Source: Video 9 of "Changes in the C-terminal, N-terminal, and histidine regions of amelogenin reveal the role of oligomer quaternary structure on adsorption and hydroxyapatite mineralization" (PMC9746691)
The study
The authors remove selected residues from recombinant amelogenin (rpM179, made in E. coli) and compare how the variants adsorb onto hydroxyapatite, the mineral of enamel, and how they affect its mineralization.

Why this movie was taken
It is one of a set, one per protein, at the higher concentration of 125 µg/ml (ppm). The protein here is H2, which lacks two histidines (H91 and H92) of the central region. There are no cells and no fluorescent markers: this is in situ atomic force microscopy of the (100) face of a single hydroxyapatite crystal in 25 mM Tris-HCl, pH 8.0, at ambient temperature. Colour is presumably surface height, brighter being higher; no height scale is printed, and the colour scaling may differ between frames. Single panel, 45 frames, with a printed clock from 0 to 127.17 min; time zero is when protein solution is injected into the liquid cell. Scale bar 200 nm.

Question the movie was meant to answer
How does the crystal surface change over time in the presence of H2 at this concentration, and how much protein adsorbs, where and in what arrangement?

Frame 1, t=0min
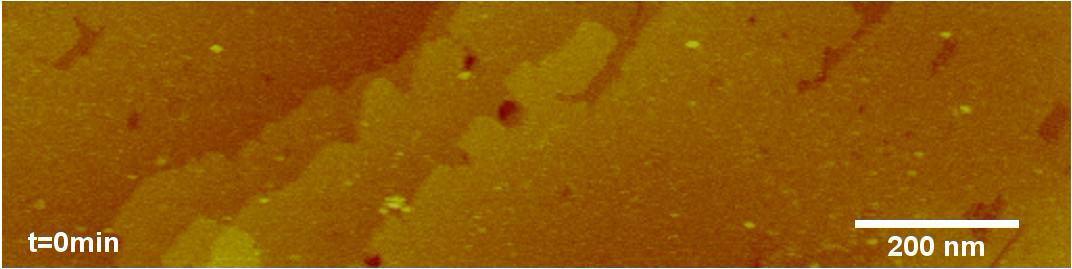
The mineral here is the (100) face of one hydroxyapatite crystal, the side face that the enamel matrix contacts as crystals elongate. In developing enamel, ameloblasts secrete amelogenin, which self-assembles into oligomers and larger nanospheres. It binds apatite and helps control where and how fast the crystals grow. H2 lacks His91 and His92 of the central region. At pH 8.0 histidines are mostly uncharged, so losing them probably alters local contacts, folding or self-association more than net charge. The experiment asks whether H2 still binds this face, how densely, and whether it favours steps, flat terraces or its own assemblies.

At injection the crystal is still largely bare. Its lattice ends in broad, flat terraces stacked like shallow stairs, separated by scalloped steps, with a few deep pits and irregular shallow hollows, probably from earlier growth or dissolution. These edges and pits expose less fully bonded ions and could be preferred binding sites, though this frame cannot test that. Only sparse raised particles sit on the terraces, plus one small cluster near a step. They could be the first H2 to arrive or material already present; height alone cannot tell. No protein layer has formed, so this frame is the baseline for later adsorption.

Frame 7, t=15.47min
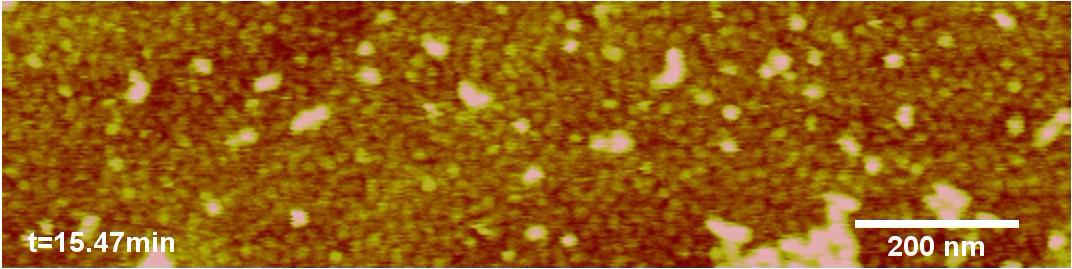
H2 has bound the (100) face in two phases: a fast one that carpets the mineral and a slower one that builds on top. The first adsorption front was caught within a single scan around 1.9 min, where lines of nearly bare crystal give way to scattered and then crowded particles. By 4.43 min a continuous granular layer hides the pits and most steps. Its grains, roughly 10–20 nm wide including tip broadening, are probably oligomers. They cover terraces as well as edges, so preferential step binding of the carpet is not evident, and losing H91 and H92 does not abolish binding.

From then on, the carpet stays dense while taller clusters accumulate, from a couple of isolated ones plus an edge patch to dozens. Allowing for drift, three of the earliest lie within about 10 nm of two deep pits and a hollow seen at injection, far more often than scattered placement predicts. Such defects may therefore seed the second tier, perhaps because protein packs more firmly there. Many clusters hold their positions between scans, so they are anchored. The edge patch more than doubled and merged by about 13 min. Probably, H2 from solution attaches to bound H2, though preformed aggregates could also be landing.

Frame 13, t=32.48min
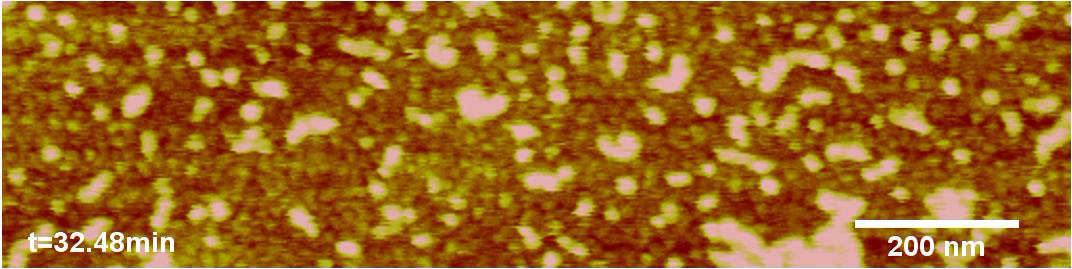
H2 keeps building a second tier on its carpet, mostly by starting new clusters rather than enlarging old ones. Raised clusters rise from a few dozen to roughly a hundred over these 17 minutes, and the raised share of the field roughly doubles from about 9% to 19%, scan by scan with no plateau. They appear across the terraces rather than along the now-buried steps. Most persist once formed, so attachment outpaces loss. Near the edge patch, compact clusters appear between successive scans, widen modestly, and one joins an elongated neighbour into a short chain. Elsewhere, neighbours link into an arch.

The edge patch also grows, by roughly 60% in the part that stays in view once drift is allowed for. Its lobes thicken and the notch between them fills, and a spot touching its rim is more likely to be covered than one touching an ordinary cluster (about 70% against 40%). So its rim does favour addition here, though only within about 10 nm. Probably, oligomers from solution stick to bound H2 through protein–protein contacts, with the patch offering more neighbours per site. Carpet grains regrouping locally could also contribute.

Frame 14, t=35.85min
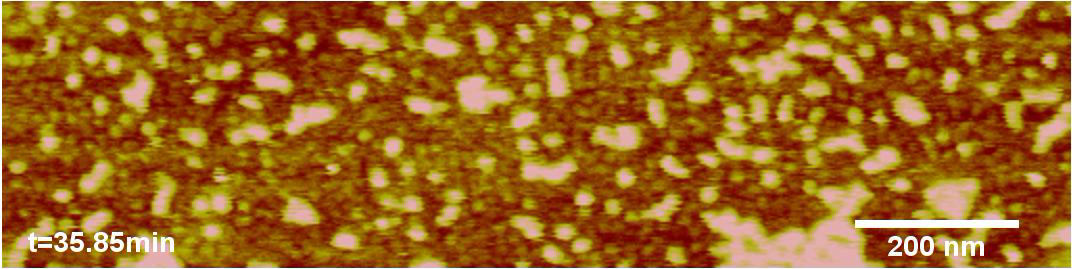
H2's second tier is mostly holding in place over these 3.4 minutes, with slow addition and some local rearrangement. Near the edge patch, the short chain and its neighbouring compact cluster return in nearly the same arrangement, so their contacts with the carpet outlast the scan interval. Between them and the patch's upper lobe, a small new raised particle appears. Farther from the patch, a faint grain is now a distinct cluster. The patch's own outline changes little.

Links between clusters look weaker than their anchoring. The arch noted earlier has opened into separate pieces close to their former sites, so it was not a stable joined assembly. Elsewhere, two adjacent clusters now form one short bar. Probably, weak H2–H2 contacts between oligomers break and re-form while the anchored units stay put. Gentle displacement by the scanning tip could also do this, and sharper imaging could separate clusters that were only touching. One interval cannot show whether accumulation is approaching a plateau.

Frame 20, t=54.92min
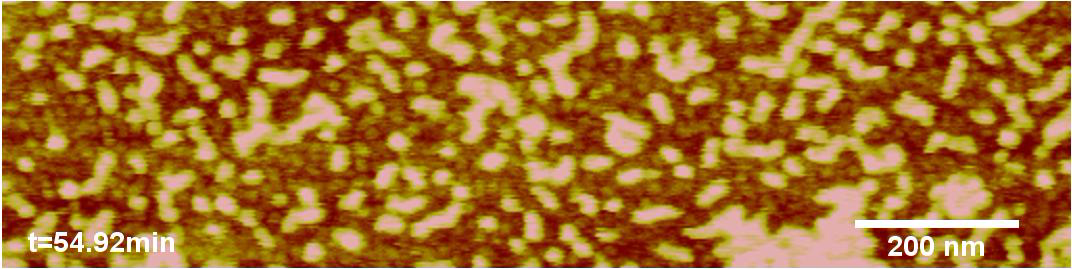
H2's second tier keeps thickening without a plateau, and more of the gain now comes from clusters joining into short chains and branches, alongside new clusters filling gaps. The raised share of the field climbs from about 21% to 34% while the number of separate pieces hardly changes, which fits joining keeping pace with new arrivals. Many single clusters of 35.85 min are now bars, bends or branched strings, mostly one cluster wide (about 18 nm, tip broadening included). One elongated cluster lengthened, bent and joined a neighbour into a branched chain. The large edge patch spreads modestly at its margins, so most addition is out on the terraces.

The links remain reversible, but some last longer than the earlier arch suggested. Beside the patch, separate clusters fused into a hook by about 39 min, held that form until about 52 min, then broke into pieces close to their former sites by 54.92 min. A nearby bar split into two units that stayed neighbours. Probably, anchored oligomers come close enough as density rises for weak H2–H2 contacts to bridge them; crowding plus tip broadening could exaggerate the joining.

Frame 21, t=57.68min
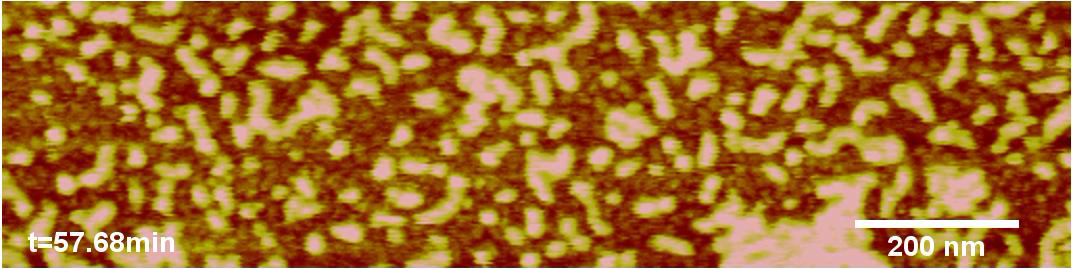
H2's second tier mostly holds its arrangement over these 2.8 minutes, but a few existing assemblies reshape and thicken, a different kind of growth from linking into one-cluster-wide strings. Above the edge patch, the branched chain's V-shaped end fills its notch and becomes a compact block, still linked to its neighbouring arch. The notch was roughly 15 nm across, about one carpet grain, so a single oligomer could have filled it, probably held by contacts with H2 on both sides. Shifting of loosely held units already there, or tip broadening, could look the same. Nearby, an irregular cluster becomes a longer, tapered one, while farther out over the terraces another bar thickens into a compact assembly.

The crescent, the bent chain and an isolated cluster around the filled notch keep their forms, so this remodelling is local. The edge patch still shows no clear advance. Net addition looks small, but one interval cannot distinguish a plateau from slow growth.

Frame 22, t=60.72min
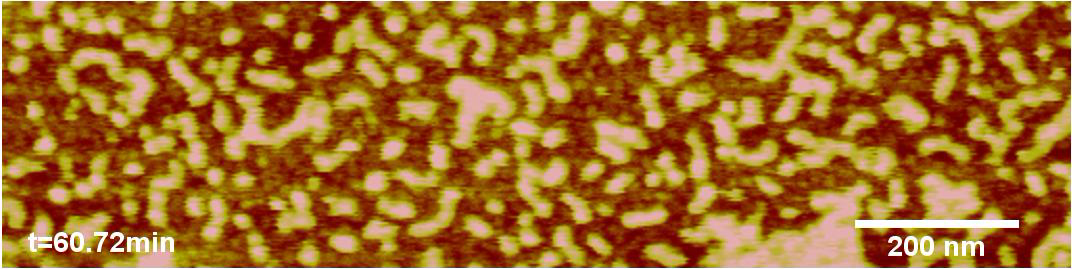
H2's second tier is remodelling more than growing over these 3 minutes: anchored assemblies stay near their sites while their outlines change in both directions. Above the edge patch, the tapered cluster becomes broader and blunter at its narrow end, while the irregular crescent beside it thins into a clean arch. The nearby bar keeps its form. The compact block that had filled its notch now has a small low spot along its upper side, so that filling is probably loosely packed and not a settled gain.

Farther out, a row of clusters links into a long hooked chain and another irregular group consolidates into a solid T-shaped mass, but a heart-shaped block gives way to slimmer pieces. Probably, oligomers shift, attach and detach at weak H2–H2 contacts while carpet contacts hold them; tip forces could contribute. The patch shows no clear advance beyond frame drift, and net addition is too small to judge here.

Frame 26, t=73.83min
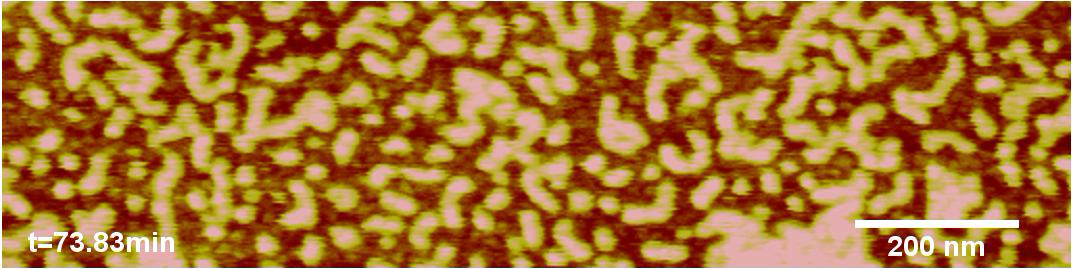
H2's second tier is now visibly growing by linkage: over these 13 minutes, neighbouring clusters bridge into longer bent and branched chains, which adds to the remodelling seen over the last short interval. Above the edge patch, a rounded cluster and the bar beneath it join by 63.92 min and stay joined. Nearby, two separate bars close into a U by 66.90 min that persists to 73.83 min, so some links outlast several scans.

Other contacts still exchange. Beneath the joined block, a two-lobed bar appears to split in the last interval, one lobe now continuous with the block's new arm and the other left nearby. Oligomers can probably swap partners while staying close to their carpet sites, though tip forces could help.

Most chains stay about one cluster wide, with open carpet between them, and do not round up into islands. Probably, carpet anchoring limits that relaxation. The patch margin barely advances.

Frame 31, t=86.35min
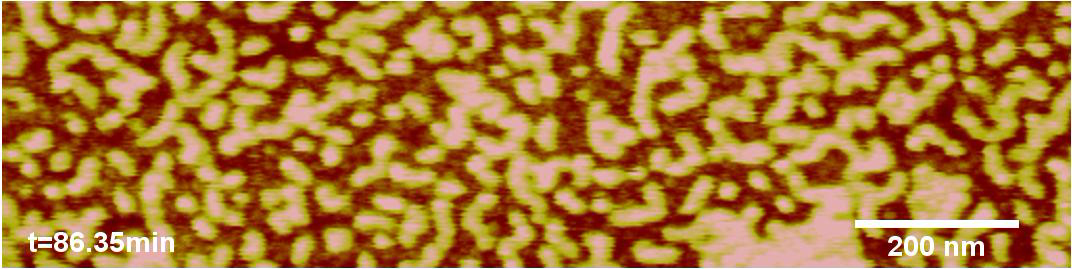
H2's second tier keeps lengthening and linking over these 12.5 minutes, while individual contacts still break and re-form. On the terrace above the edge patch, the inner arm of a large branched assembly loosens from the mass above it by 76.58 min and stands apart as a free bar at 78.87 min. A low bridge returns by 81.02 min and is still there at 86.35 min. The arm hardly moved while unlinked, which supports carpet anchoring with weaker H2–H2 links. The long limb beside it stays joined throughout, with only a shallow seam where it meets the mass. The limb's free end extends roughly 15–20 nm toward a neighbouring compact block, about one cluster's length, while staying one cluster wide, so oligomers probably add or shift end to end.

That block gains a shallow central low spot and becomes ring-like while its outline persists. Oligomers may have left or moved from the centre to the rim; lower central packing is another explanation, since height scaling can expose a shallow dip. Elsewhere, chains crowd closer, and a bent one now appears to meet the edge patch, but many short pieces remain separate and the patch itself has not clearly advanced.

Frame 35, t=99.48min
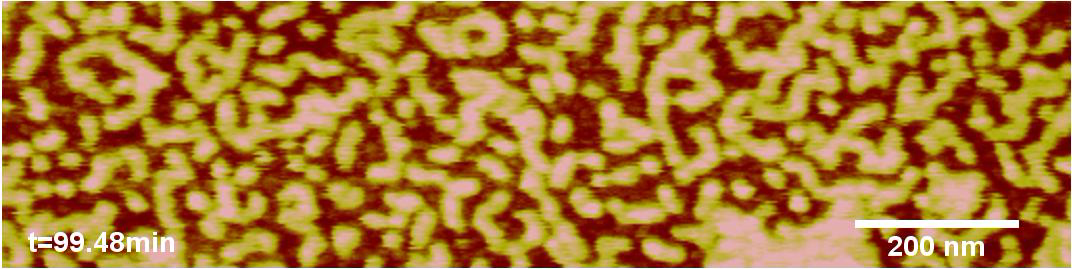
H2's second tier is now closing on itself: over these 13 minutes, chain ends meet neighbours or their own assembly, making closed loops and a more connected network. Above the edge patch, the hook inside the large branched assembly reaches the long limb. Its lower arm's links on both sides thin at 92.83 min, then thicken to complete a ring by 96.70 min. The limb's tip also joins the U-shaped cluster below, and both connections persist at 99.48 min, when the neighbouring block's corner meets the limb too. Farther out, a block and its neighbouring hook, and two facing curved limbs, similarly close into rings.

Carpet inside the larger rings stays low, so linking does not lead promptly to filling. Probably, anchored oligomers shift slightly or new ones bridge short gaps, with weak H2–H2 contacts holding the joins; crowding and tip broadening could exaggerate closure. The low spot in the ring-like block deepens at 96.70 min, then returns to about its earlier depth, so its centre is not steadily emptying. The edge patch shows no clear advance beyond chains meeting its margin.

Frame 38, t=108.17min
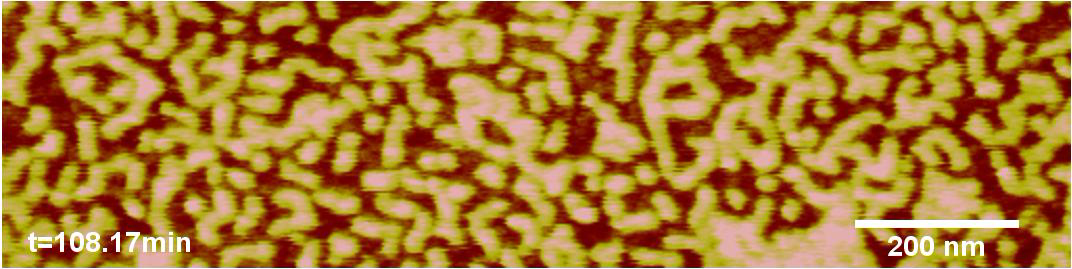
H2's second tier is turning over its contacts more than gaining material over these 9 minutes, as rings form, partly fill and exchange links near fixed sites. Toward the middle of the field, a notched block closes around its pocket by 105.12 min and keeps an open centre down at carpet level. Nearby, a smaller ring's centre rises part of the way toward its rim by 108.17 min, so the assembly looks more compact. Enclosed carpet can therefore partly fill, though larger rings remain open. Probably, a small gap needs only an oligomer or two, or a slight shift of the rim, while wider ones need many; tip broadening would also hide small gaps first.

Above the edge patch, the link between the large ring's lower arm and side arm thins slightly at 105.12 min, then thickens again. The assembly's lower hook gains a contact with its neighbour as the triangular block on the other side detaches. This partner exchange fits weak H2–H2 links over firmer carpet anchoring. The edge patch shows no clear advance, and overall coverage rises only from about 53% to 55%, so further net addition is probably slow.

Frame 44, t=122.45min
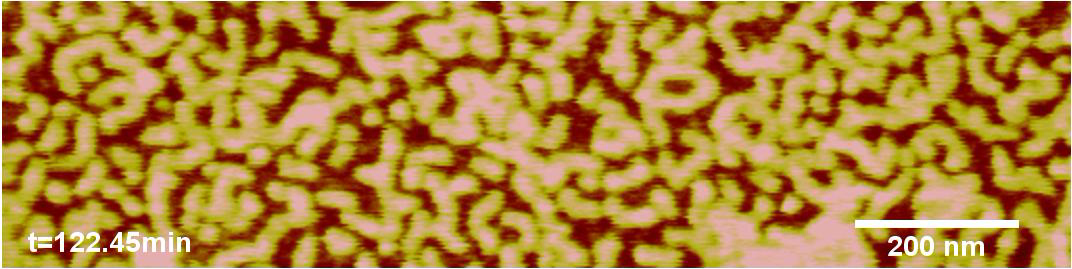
H2's second tier is still exchanging contacts in place, and even its rings are not end states. Far from the edge patch, a large ring loses the contact closing its lower side by 115.40 min. Its inner arm briefly meets a straight bar below, then by 117.80 min lets go and draws back as a free finger. A knob on the ring's other limb separates and stands alone inside the remaining hook by 122.45 min, while the finger and lower arm nearly enclose a smaller pocket. The bar, meanwhile, gains a foot and becomes L-shaped.

The outer limbs barely move throughout, so probably carpet contacts hold them while oligomers at loose ends shift or swap partners; tip forces could contribute. Other enclosures last: the mid-field block's pocket still reaches carpet level at 110.72 min and beyond, and the oval ring above the edge patch stays closed. Material is still being added meanwhile, as the raised share of the field climbs from about 55% to 60% over these 14 minutes, mostly as more strand rather than wider strand. The patch shows no clear advance.

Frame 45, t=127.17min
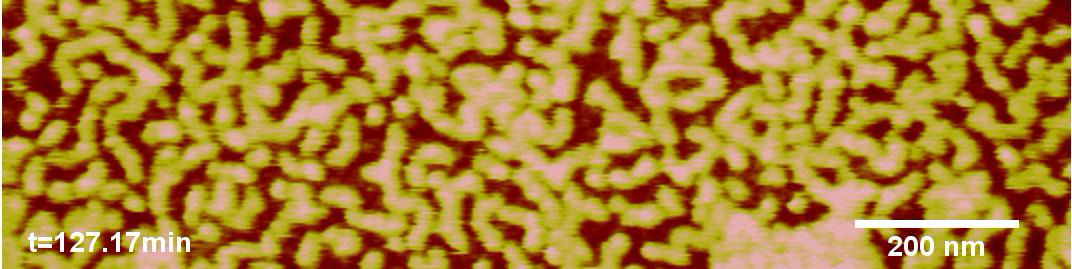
H2's second tier ends the recording still swapping contacts, with little visible net gain over these 4.7 minutes. Beside the edge patch, an L-shaped assembly comes apart: its upright arm shortens into a compact cluster while its foot stays nearby as a stubby, branched bar. Just below, an arched limb loses its link to the neighbouring mass and becomes a free hook. The pieces stay close to their old sites, so oligomers probably detach or shift at weak H2–H2 contacts while the carpet holds the rest; tip forces could help.

Far from the patch, the hook that held the free-standing knob reorganises into longer, nearly parallel strings, so that enclosure was also transient. The oval ring stays closed, and the patch barely advances.

After two hours, H2 has covered the face with a dense carpet bearing a crowded, maze-like tier of strands about one cluster wide. Raised cover has reached about 60%, and most strands now touch, leaving only some 25 separate pieces where roughly a hundred stood at 32 min; there is no long-range order. Adsorption has slowed without stopping, and contacts still turn over.

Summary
Amelogenin H2 coats the (100) face of apatite quickly, then slowly builds a second tier. At 0 min the mineral shows terraces, scalloped steps and pits with only sparse particles. From about 1.9 min H2 arrives, and by 4.43 min a continuous granular carpet, probably of oligomers, hides the pits and most steps. Taller clusters then appear across the terraces, some of the first at former pits, reaching roughly a hundred by 32 min. From about 36 to 100 min, clusters link into bent and branched chains about one cluster wide (about 18 nm), and by 96–99 min some close into rings. Links break and re-form while most pieces stay near their sites, so carpet anchoring probably outlasts H2–H2 contacts, though tip forces could contribute to the exchange. Raised cover grows by about 0.6% of the field per minute until about 74 min, then about half as fast, with no plateau. By 127.17 min a crowded, maze-like network covers about 60% of the field. A large edge patch, established early, roughly doubles between 10 and 32 min and then advances slowly, partly as chains meet its margin.

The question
The movie answers this partly. Time course and arrangement are clear: bare terraces (0 min), carpet (4.43 min), scattered clusters (35.85 min), short chains (60.72 min), rings and network (99.48 min), and a disordered, largely connected maze (127.17 min). The carpet covers terraces and edges alike, with no evident step preference and no long-range order. Amount is only partly answered. The raised tier grows from about one-fifth of the area at 35.85 min to three-fifths at the end, but without a height scale neither mass nor layer thickness can be read. The companion movies help with cause. At the same concentration, wild-type protein makes a carpet with a few taller clumps but no such network in two hours, while H8, another variant in the set, builds scattered clusters more slowly. H2 at 15.6 ppm carpets more slowly and shows no comparable tier by 94 min. So the network probably needs both this variant and a high concentration, though each is a single recording with its own height scaling.

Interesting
First, strands lengthen and join but do not widen. Between 32 and 127 min total strand length grows nearly fourfold and separate pieces fall from about a hundred to about 25, while mean width stays near 18 nm. H2 may have end-biased contacts, or carpet anchoring may prevent rounding into islands. The pattern is clear; the cause is uncertain. Calibrated, sharp-tip AFM on apatite and on a non-mineral surface could separate these.

Second, contacts still exchange late in the recording, as rings open and arms swap partners near fixed sites. From mid-recording, each scan interval typically raises and lowers about 4–8% of the field each, well above the usual net change, though alignment and tip noise add to that. This suggests weak H2–H2 links over firmer anchoring. I am moderately confident, because the tip could disturb links. Varying scan force and leaving areas unscanned would test that; washing out free protein would show whether the links hold without resupply.

Third, the carpet between clusters looks lower and smoother as chains grow. Carpet oligomers may be recruited into the upper tier, making it partly reorganisation rather than new adsorption. My confidence is low, since height rescaling could produce this. Absolute heights, quartz crystal microbalance on apatite-coated sensors, or adding differently labelled H2 after carpet formation would distinguish them.

